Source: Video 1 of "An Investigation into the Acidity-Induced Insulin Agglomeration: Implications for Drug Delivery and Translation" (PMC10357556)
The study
The authors keep recombinant human insulin at pH 3 and 37 °C for 2 to 72 h, at 0.125, 0.25 or 0.5 mg/mL, and examine it by electron microscopy, nanoparticle tracking, zeta potential, circular dichroism and fluorescence lifetime imaging. No cells are filmed.

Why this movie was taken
It is a nanoparticle tracking recording, used for hydrodynamic size, of unlabelled insulin at 0.5 mg/mL after 2 h at 37 °C. The suspension was injected into the chamber of a ZetaView PMX 110 and measured at room temperature (25 °C). There is no dye: bright spots on the dark field are light scattered by particles. Single panel, greyscale. The stated camera rate is 30 frames/s (sensitivity 85, shutter 70); sizes were averaged over three cycles, so the file may not be one continuous view. No clock or scale bar is shown. The companion AVI is the zeta potential recording; the frames carry no label, so the identification rests on file order and caption.

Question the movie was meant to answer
Are there trackable particles in the suspension, and how do they move and vary in brightness?

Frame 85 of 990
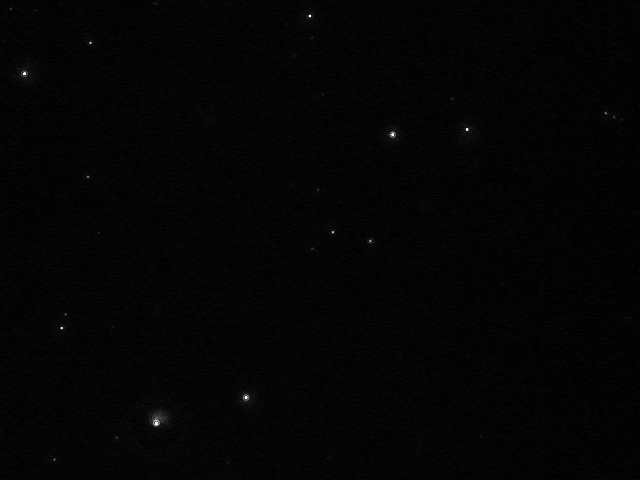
Insulin is a 51-residue, two-chain hormone, about 5.8 kDa. Near neutral pH, zinc holds it in hexamers. At pH 3, protonation of the zinc-binding histidines should release the metal, leaving small species: other work places insulin mainly as dimers and tetramers between pH 2 and 8, and as monomers only below pH 2 (PMC5751154). They carry net positive charge and repel one another, yet warming lets some molecules partly unfold and expose hydrophobic surface, which can seed oligomers and eventually amyloid fibrils. Tracking asks whether 2 h at 37 °C has produced assemblies large enough to follow. Solvent collisions drive their Brownian motion, and smaller particles diffuse faster, giving hydrodynamic size.

The suspension already contains discrete scatterers, but they are sparse: roughly two dozen stand out, against some 5 × 10^16 insulin molecules per millilitre. Small oligomers, a few nanometres across, scatter too weakly to appear, so the dark background probably hides most of the protein. The particles are heterogeneous: a few are intense and ringed, many barely detectable. Scattering rises steeply with size, so the brightest are probably large aggregates, although depth in the light sheet also alters brightness and rings. One ringed particle carries a diffuse glow to one side, from an out-of-focus neighbour or from its own irregular shape. No fibrils are resolved, and without a label dust or bubbles remain possible. Motion cannot be judged yet.

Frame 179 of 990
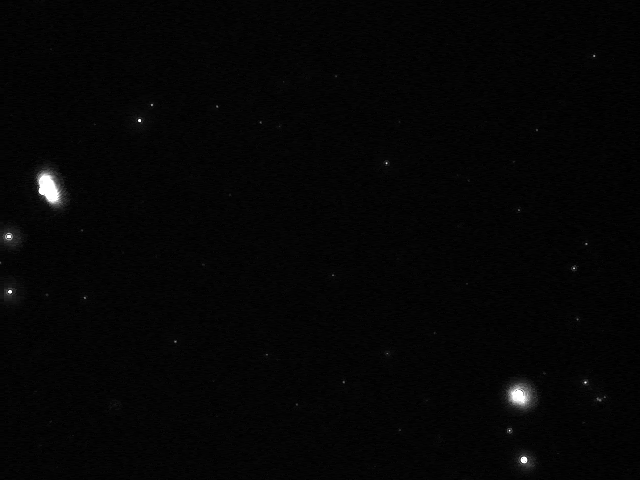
The insulin assemblies are diffusing individually while a slow bulk flow carries them, bright and faint alike, in one direction. Convection or residual flow after injection probably drives it, and tracking must subtract it before it gives size. Almost the whole particle pattern was replaced just after the previous view, far too abruptly for aggregation, so the instrument probably moved to another chamber position.

In this new region, one assembly near the edge behaves as a large, irregular aggregate tumbling. It flares to saturation at least four times in about 3 s of footage, collapsing between flares to a point or a faint double dot and taking a different lobed outline each time. One collapse, near frame 112, cuts its scattering about forty-fold within roughly a fifteenth of a second. Depth drift and growth are both too slow for that; a rough particle sweeping narrow beams of scattered light across the camera is not. The intense assembly at lower right also varies about tenfold from moment to moment while hardly moving.

Brightness in one frame therefore does not reliably indicate size, and glare prevents reading the lobed patch as a fibril. Twice, near frames 120 and 150, every particle steps forward at once and several appear or vanish, as though the recording paused.

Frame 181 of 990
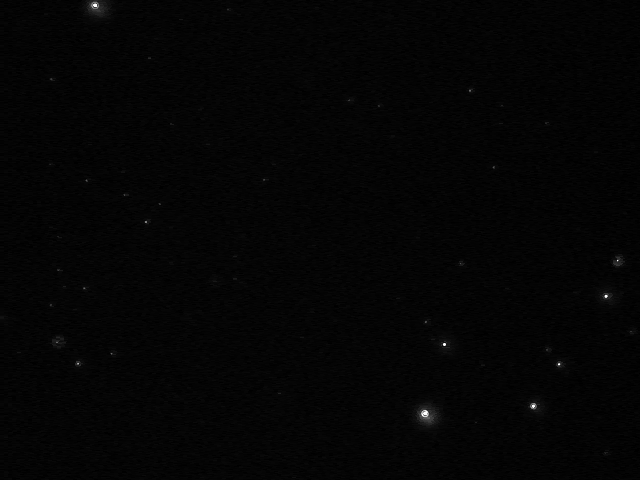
The suspension did not reorganise here; the instrument has almost certainly moved to a third chamber position. Every particle is replaced between one frame and the next (about 1/30 s), including the saturated lobed aggregate, which has left the view rather than dissolved. Coming roughly 90 frames after the previous switch, this supports a scan of about 3 s per position. The 990 frames would hold eleven such segments, which matches the ZetaView's usual eleven-position scan.

The new volume is an independent sample of the same insulin suspension. It again holds a few strong scatterers among many faint ones, so the heterogeneity is not peculiar to one spot. No particle here resembles the lobed patch, suggesting that such large assemblies are rare and could weigh unevenly on averages. The dim, speckled discs are probably particles outside the focal plane. Short sideways tails on faint particles share one direction, so they probably reflect the position change or video encoding, not fibrils.

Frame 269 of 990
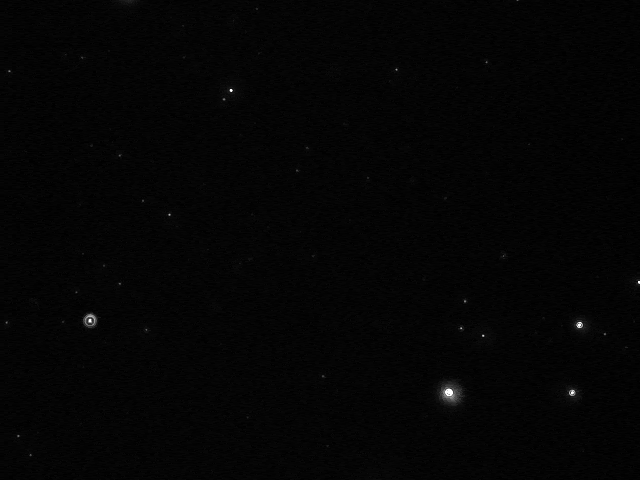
The assemblies are diffusing while a shared flow carries them through the light sheet. This volume stays in view for about 3 s of footage, supporting the scan interpretation, but not without interruption: near frames 210 and 240 every particle steps forward at once by about as much as it otherwise drifts in two-thirds of a second. Particles also spread apart in that step far more than usual, which a flow pulse would not cause, so these are probably short unrecorded gaps.

The gaps explain some apparent events. Two neighbours swap visibility, one becoming bright and ringed while the other dims to a point, and a compact scatterer appears away from the edges, all exactly at the second gap. Unseen changes of depth or orientation suffice; insulin need not have joined or left.

Within the continuous stretches, the speckled disc flashes into an intense ringed particle at least six times, usually for less than about a tenth of a second, then returns to its faint disc. Steady movement into focus would not reverse like this; a rough, tumbling aggregate seen out of focus would. The brightest assembly likewise fluctuates about fourfold. Particles drift the same way but unequally, so net distance alone cannot give size. No fusion or breakup is evident, and the sideways tails have gone, so they were not fibrils.

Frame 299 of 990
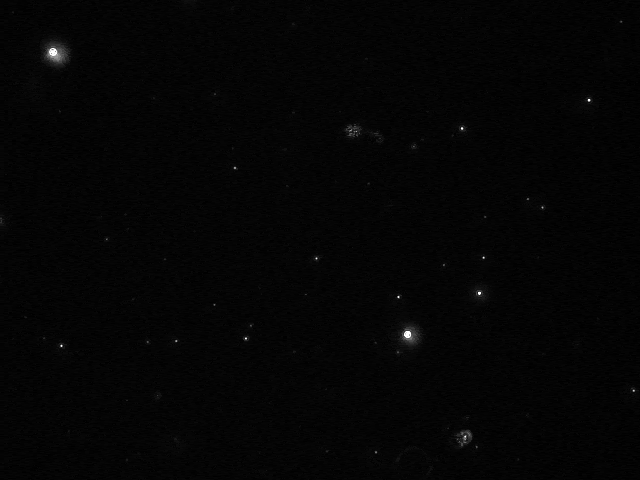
The insulin assemblies here are tumbling and jostling independently as a slow shared flow carries them. This is a new sample volume: the whole pattern was replaced just after the last view, about 90 frames after the previous switch, as the scan reading predicted.

Over roughly 0.8 s, one scatterer vanishes, returns, then vanishes again, and the brightest assembly dims and recovers twice while several neighbours stay steady, arguing against a simple lamp flicker. Such quick reversals favour rotation of irregular aggregates over depth drift: submicron particles reorient in tenths of a second or less, but diffuse less than a micrometre in that time.

Two faint particles draw close and then separate, so this apparent encounter produced no lasting binding. They may have differed in depth; charge repulsion at pH 3 is also possible.

The speckled discs and the large faint ring travel with the flow, probably as out-of-focus particles. Their grainy interiors could reflect loose, irregular aggregates, though internal structure is not resolved.

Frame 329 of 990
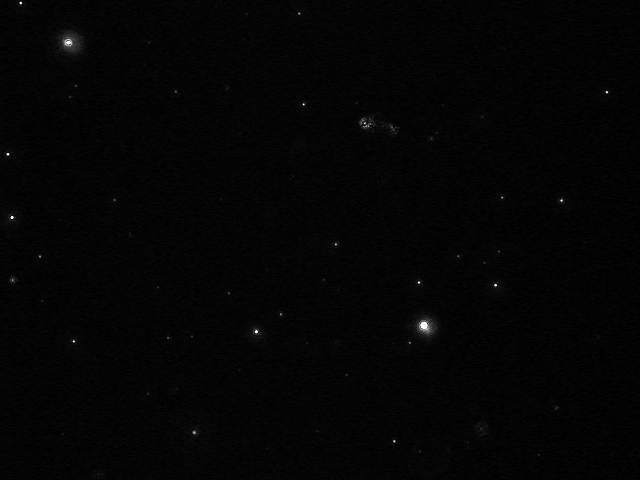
The insulin suspension is still drifting through the same volume, but not evenly. Almost half the shared displacement comes in a single step at the start, then the particles creep. In that step they also scatter relative to one another about as much as they normally do in 0.6 s. A flow pulse would move them together, so this is almost certainly an unrecorded gap, one that would bias size estimates if treated as one frame.

Two neighbours in the lower part of the field separate almost steadily after the gap, more than tripling their spacing within a second. Brownian motion should be more erratic, so they probably lie at different depths in sheared flow. By contrast, a speckled disc and its smaller companion keep nearly the same spacing and orientation, across the gap as well, with a faint bridge between them. Independent particles here usually change spacing by more, so they are probably one large, loosely joined aggregate.

The brightest assembly flares, dims sharply, recovers and dims again while the other intense scatterer changes less, again favouring tumbling. A lower-left scatterer also flares briefly near frame 315. The lower speckled disc loses most of its light across the gap and fades slowly afterwards, whereas the large ring brightens until about frame 305 and then fades; depth or rotation could explain either. No fusion or breakup is evident.

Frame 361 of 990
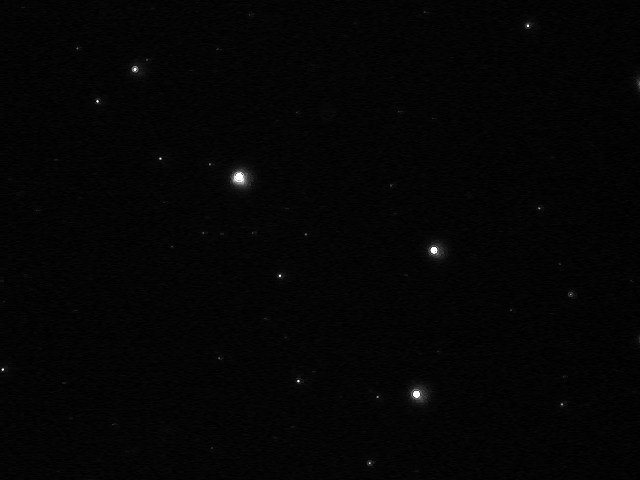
The insulin assemblies keep drifting and tumbling for about another second before the chamber position changes again on schedule, so the particle pattern at the end belongs to a new sample volume.

Their forward jump just after the previous view repeats one seen 30 frames earlier. This probably marks short unrecorded gaps rather than flow pulses. The faint large ring reappears across this jump, so its earlier fade cannot establish steady depth drift.

After the jump, one lower scatterer dims, flares and dims again while drifting only slightly, favouring an irregular, tumbling aggregate. A compact scatterer near the centre instead fades almost away beside a steadier neighbour, which could reflect depth or orientation. The speckled disc and companion still travel together at nearly constant spacing, strengthening the joined-aggregate reading without proving contact.

The new volume again holds a few intense scatterers among many faint ones. Sideways tails return after the switch, confirming they are unlikely to be fibrils.

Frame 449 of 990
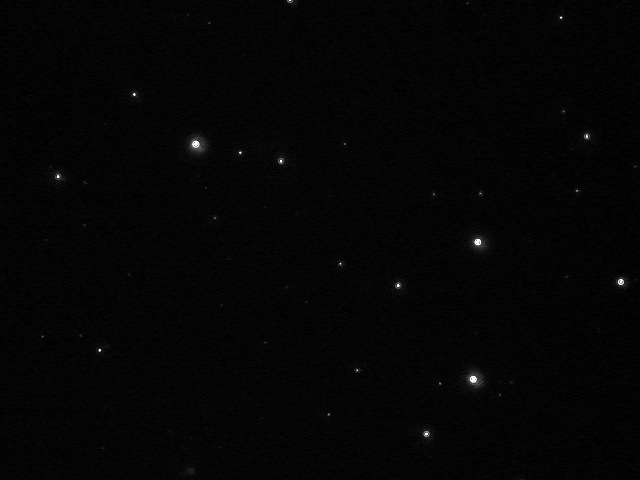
The insulin assemblies keep drifting through one volume, while their brightness separates two kinds of particle. The largest scatterer flares and collapses again and again, at least six times and over about a tenfold range, as expected of an irregular aggregate tumbling. Two other intense ones stay strong, and the lower of them varies by only a few per cent over the same 3 s. Lamp or camera flicker therefore cannot explain the flares, and that steady particle is probably compact or nearly round. A nearby faint point meanwhile grows roughly tenfold over the volume into one of the brightest, haloed assemblies, despite brief dips. Gradual change of depth fits best; insulin addition in 3 s is improbable.

Between frames 389 and 391, a ringed particle vanishes for good far from any edge and a compact one appears mid-field, later strengthening and gaining a ring. All particles step forward at that moment and again near frame 420, while the drift between the two steps is no faster than before. The turnover and both steps therefore fit unrecorded gaps rather than a flow pulse. Such turnover shortens tracks, making individual size estimates noisier. No fusion or breakup is evident.

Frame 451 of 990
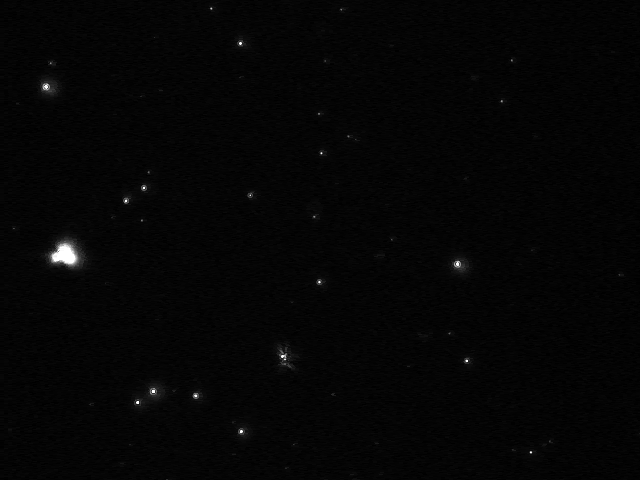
The suspension has not aggregated in this instant; the instrument has moved on schedule to a sixth chamber volume, replacing every particle within two frames, so nothing here can be tracked back to the previous view.

This volume contains two unusual assemblies among the familiar compact scatterers and faint points. One is a saturated, three-lobed patch, probably a large irregular aggregate or several particles clustered together; glare exaggerates its size, and dust or a bubble remains possible. Such patches have now appeared in two of six volumes, so they are less exceptional than I suggested at frame 181, though still a tiny fraction of particles.

The other has a bright core with flecks radiating around it, perhaps interference from a rough, loosely packed aggregate partly out of focus. Human insulin can form radial amyloid spherulites in acid even at 37 °C, but in one such study that took about 20 h of pre-incubation at ten times this concentration (PMC9392779). These flecks do not resolve fibrils and cannot identify one. Tumbling and drift need later frames.

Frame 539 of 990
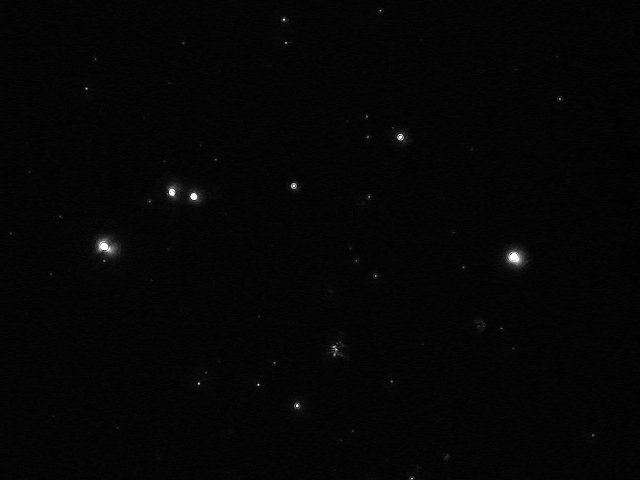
The insulin assemblies are drifting and turning within one sample volume, with no visible fusion or breakup. The lobed assembly behaves like a large, irregular aggregate tumbling. Its saturated patch collapses to a compact spot near frames 479, 505 and 539 and swells again after the first two, passing through round, elongated and two-lobed outlines; near frame 531 it is split into two lobes by a dark band. A round bubble should not do this, though dust is not excluded.

The flecked assembly persists for the whole 3 s. Its core fades and its flecks rearrange as it travels, which fits changing interference from a rough, loose aggregate better than fixed radial fibrils.

Two close neighbours brighten together while three particles below them fade, probably through depth. The strongest gradual change is on the opposite side, where a fading particle turns about frame 480 and brightens roughly tenfold by the end. A faint point also becomes bright and ringed in the last half-second. Both are too fast for insulin addition; the steady rise fits a particle moving into the light sheet.

The particles step forward together between frames 479 and 481 and between 509 and 511, matching the earlier one-second rhythm of unrecorded gaps; between steps their drift is unchanged.

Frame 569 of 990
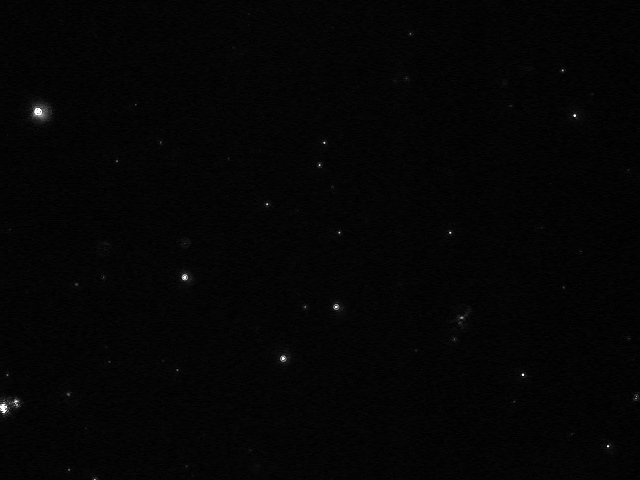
The insulin assemblies belong to a seventh sample volume, reached on the roughly 90-frame schedule; within it they share a slow drift, and no fusion or breakup is evident. A paired, speckled patch moves in from one edge and brightens as more of it enters view. It is probably a large irregular aggregate or a close pair of them, so patches of this kind now appear in three of seven volumes.

Opposite it, another assembly's core fades while branching streaks become clearer, probably through rotation or defocus of a loose aggregate; the streaks do not resolve fibrils. A faint companion keeps nearly constant spacing, so the two may be joined or simply at similar depth.

Two compact scatterers fade, consistent with leaving focus. One near the lower right dims about threefold, rebounds within roughly a sixth of a second, then sinks to about a tenth of its starting brightness with only a weak revival at the end. The quick rebound favours tumbling, the longer decline depth or a slower turn. The brightest assembly drifts less far than that lower-right particle, again fitting depth-dependent flow plus Brownian motion.

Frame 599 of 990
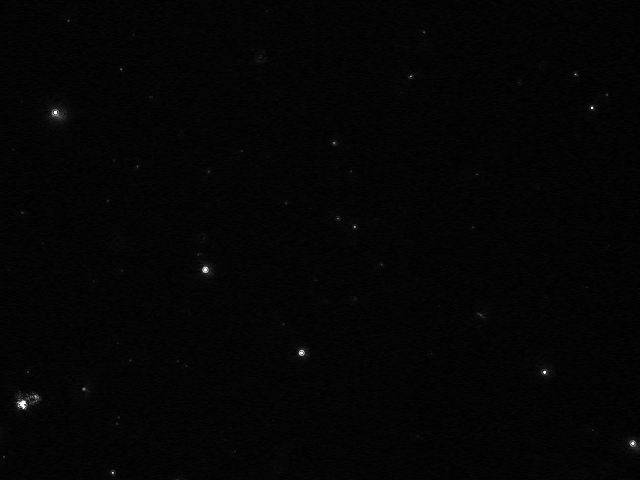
The insulin assemblies keep drifting and tumbling within the seventh volume, with no visible fusion or breakup. About 40% of their shared displacement comes in the first sixth of a second. One compact particle also disappears and faint rings appear in that step, the turnover expected across another unrecorded gap on the one-second rhythm.

The paired patch, now wholly in view, behaves as a unit: both parts travel similar distances and stay close while the smaller dims, favouring one irregular aggregate over a chance overlap. The branching assembly instead fades to a short streak and its companion disappears. Their separation and orientation had already changed, weakening my suggestion that they were joined.

A ringed mid-field particle fades almost away, probably through depth. Near the lower right edge, a compact scatterer nearly vanishes, then returns bright and ringed, a reversal that orientation or depth explains better than growth. The brightest assembly now drifts about four-fifths as far as its lower-right counterpart, so the earlier twofold difference was not a stable property of either particle.

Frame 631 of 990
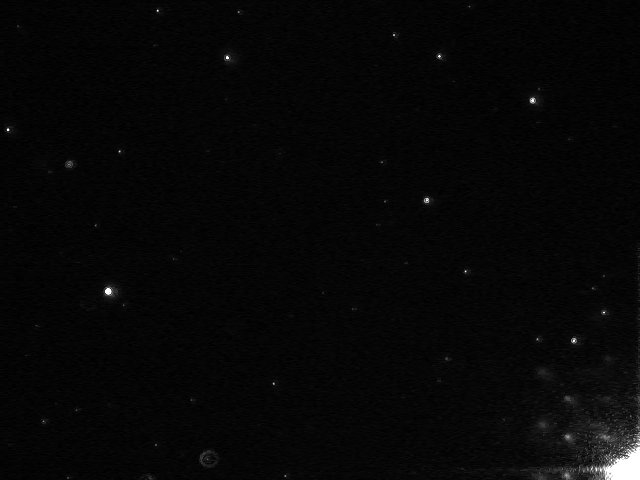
The insulin assemblies keep drifting and tumbling in the seventh volume for almost a second. Then the scheduled change brings in an eighth, so the glare at the end did not grow from anything seen before.

The paired patch covers half its drift in the first sixth of a second, and particles appear or dim abruptly then, as expected from another unrecorded gap. Its smaller lobe regains brightness at nearly constant spacing, further supporting one turning aggregate. The lower-right scatterer dims, flares, nearly fades and flares again, favouring tumbling. The upper-left one flares, then fades steadily to a point, more consistent with depth. The branching streak gives way to faint spots, so its branches were not a stable fibrillar outline.

In the new volume, a saturated object cut off by the corner scatters far more light than any assembly so far. It could be a huge aggregate, a bubble, debris or chamber-surface reflection; movement with the flow would argue against a reflection. The hazy spots around it may be defocused particles or stray-light interference, so they should not be read as insulin budding from it.

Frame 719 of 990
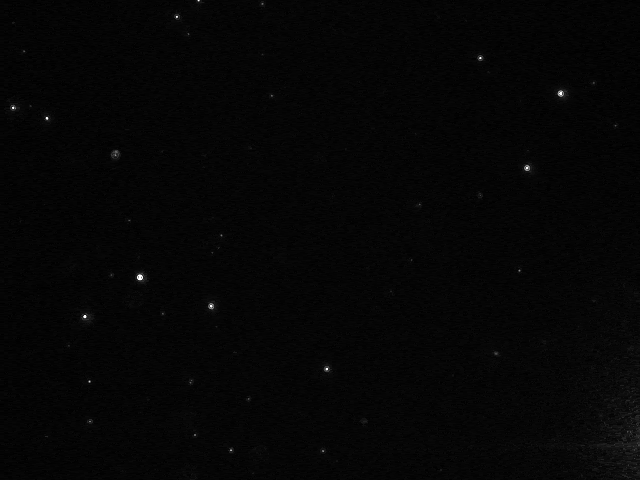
The giant scatterer in the corner is being carried out of the eighth volume with the flow. Its saturated area retreats over about 2 s of footage, partly in steps near frames 660 and 690 where every particle also jumps forward, and only faint stray light remains by the end. A fixed chamber-surface reflection is now unlikely; a huge aggregate, bubble or debris remains possible. The hazy spots travel with it and keep nearly fixed spacing until it leaves. Independent insulin particles should jostle apart, so the spots are probably interference or stray light from the giant object.

A second large object shows itself only briefly. Near frame 675, a broad, uneven glow flares beside the speckled disc where there had been at most a faint spot, and is gone by frame 681. About a fifth of a second is too short for assembly, so it is probably a big out-of-focus aggregate that turned momentarily toward the camera.

The insulin assemblies otherwise drift and vary as before, with no visible fusion or breakup. The brightest left-hand assembly dims strongly, then recovers as a double-lobed spot, and the speckled disc dims and returns several times, both favouring tumbling. The large ring near the bottom brightens, then fades, perhaps through depth. One ringed particle vanishes and another appears mid-field exactly at the first jump, fitting the unrecorded-gap rhythm.

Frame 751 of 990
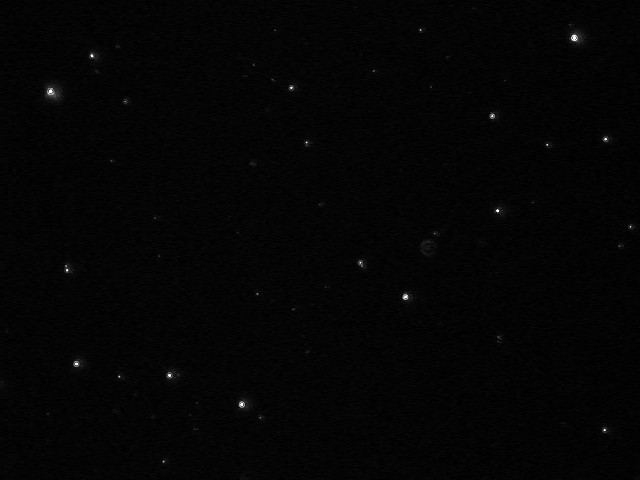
The insulin assemblies now belong to a ninth sample volume, reached on schedule, so the giant object's stray light has left the view rather than dissolved. Within this volume, the brightest assembly dims to less than half of its starting brightness by about frame 729 and partly recovers before dimming again. Such reversals within a second favour an irregular, tumbling aggregate. The large ring beside it also pulses, so defocus alone may not explain it.

Two faint particles near the left edge draw together steadily, to about a quarter of their first measured spacing, but end as two spots; they may lie at different depths, and one close approach does not show binding. A dim pair in the lower right instead changes orientation and spacing, which would fit a rotating two-part aggregate or two independent neighbours.

Between the last two frames sampled, the whole pattern jumps forward, the brightest assembly drops to a faint point, and several faint particles, including two at upper left, brighten together. This fits another unrecorded gap on the one-second rhythm, so these changes need not be sudden; insulin addition would not synchronise separate particles.

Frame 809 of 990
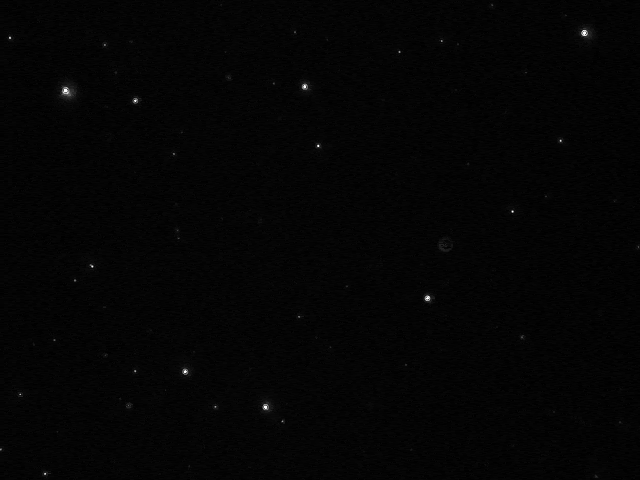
The insulin assemblies are still drifting through the ninth volume, and their brightness is governed by rotation and depth, with no visible breakup. The central scatterer dims, recovers, nearly fades and brightens again, while the intense assembly at upper left shrinks, flares to a saturated patch and then becomes lobed. Such reversals again favour irregular, tumbling aggregates. The scatterer at upper right instead brightens, then fades and stays lost, as expected if it leaves the light sheet. A faint particle beside the upper-left assembly almost disappears, then becomes ringed within about half a second, too fast for insulin addition.

The pair near the left edge separates slightly as its fainter member moves around the brighter one, then closes to an elongated spot. After the jump near frame 780 a similar pair is still there, mostly unresolved but briefly two spots again near frame 801. Two independent particles would usually wander farther apart in this time, so they may be loosely joined. Overlap in depth would look similar, and identity across the jump is not certain.

That jump fits the one-second gap rhythm. Sideways tails return with it, suggesting they mark discontinuities in the recording.

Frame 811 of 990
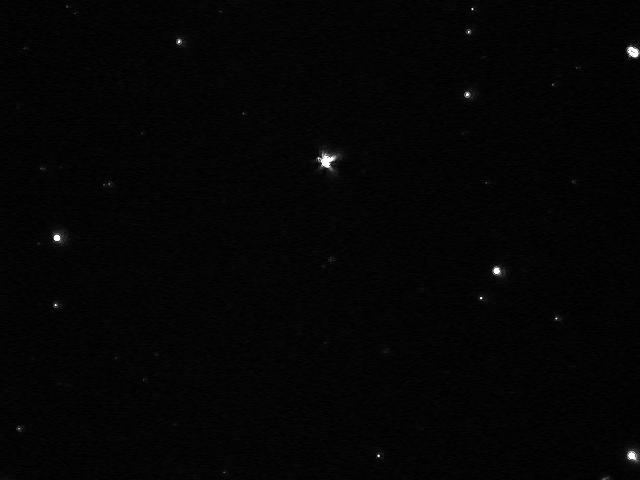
The suspension has not assembled a new structure here; the scan has moved on schedule to a tenth chamber volume, replacing every particle within two frames. The left-edge pair of the ninth volume is lost with the switch, so whether it joined must stay open.

This volume again mixes a few intense scatterers with many faint ones. The strongest, above the centre, has a saturated core with unequal rays. It is probably a large, irregular aggregate whose rough surface throws light in several directions, although dust or a bubble is possible. The rays invite comparison with amyloid spherulites. Human insulin does form these in acid at 37 °C in other work, but after about 20 h rather than 2 h and at ten times this concentration (PMC9392779), and glare or interference could produce the same star. Rays that change as it tumbles would argue against fixed fibrils.

A mottled, saturated patch near the upper right edge is probably another large aggregate, so bright irregular scatterers keep recurring across volumes. The faint sideways tails again accompany the switch.

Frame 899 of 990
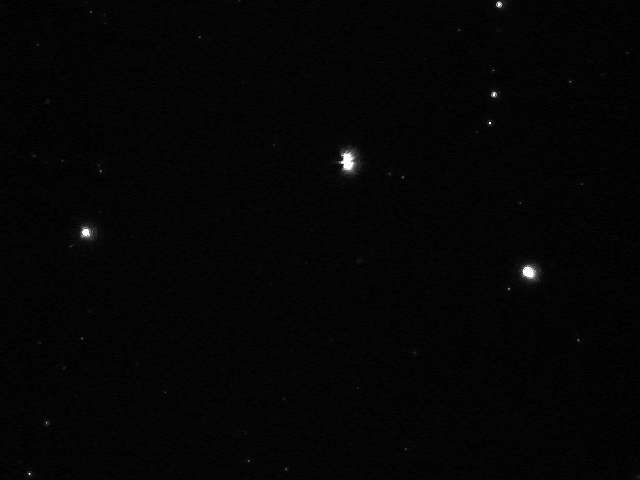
The large star-like assembly is turning over within the tenth volume, more slowly than the smaller flashing ones. Its rays hold nearly the same pattern for most of the first second, then give way to a saturated block, two lobes, three lobes, a rayed X and finally an upright double lobe, while its total brightness never falls far. Slow turning fits a very large particle. Because the rays do not survive as one pattern, they argue against a fixed set of radial fibrils and favour interference from a rough aggregate, perhaps of insulin; dust is not excluded.

A hazy scatterer below it sharpens into a ringed point, then blurs away, much as a particle crossing the focal plane would. The intense left-hand assembly instead swells and shrinks repeatedly, favouring rotation. Two faint points end beside the large assembly, but one had travelled alongside it since early on and the other appears beyond that one, so there is no evidence of budding.

The mottled patch leaves with the flow. More than a third of the shared drift comes in two instantaneous steps, just before frame 841 and just before 871, fitting the unrecorded-gap rhythm. No fusion or breakup is evident.

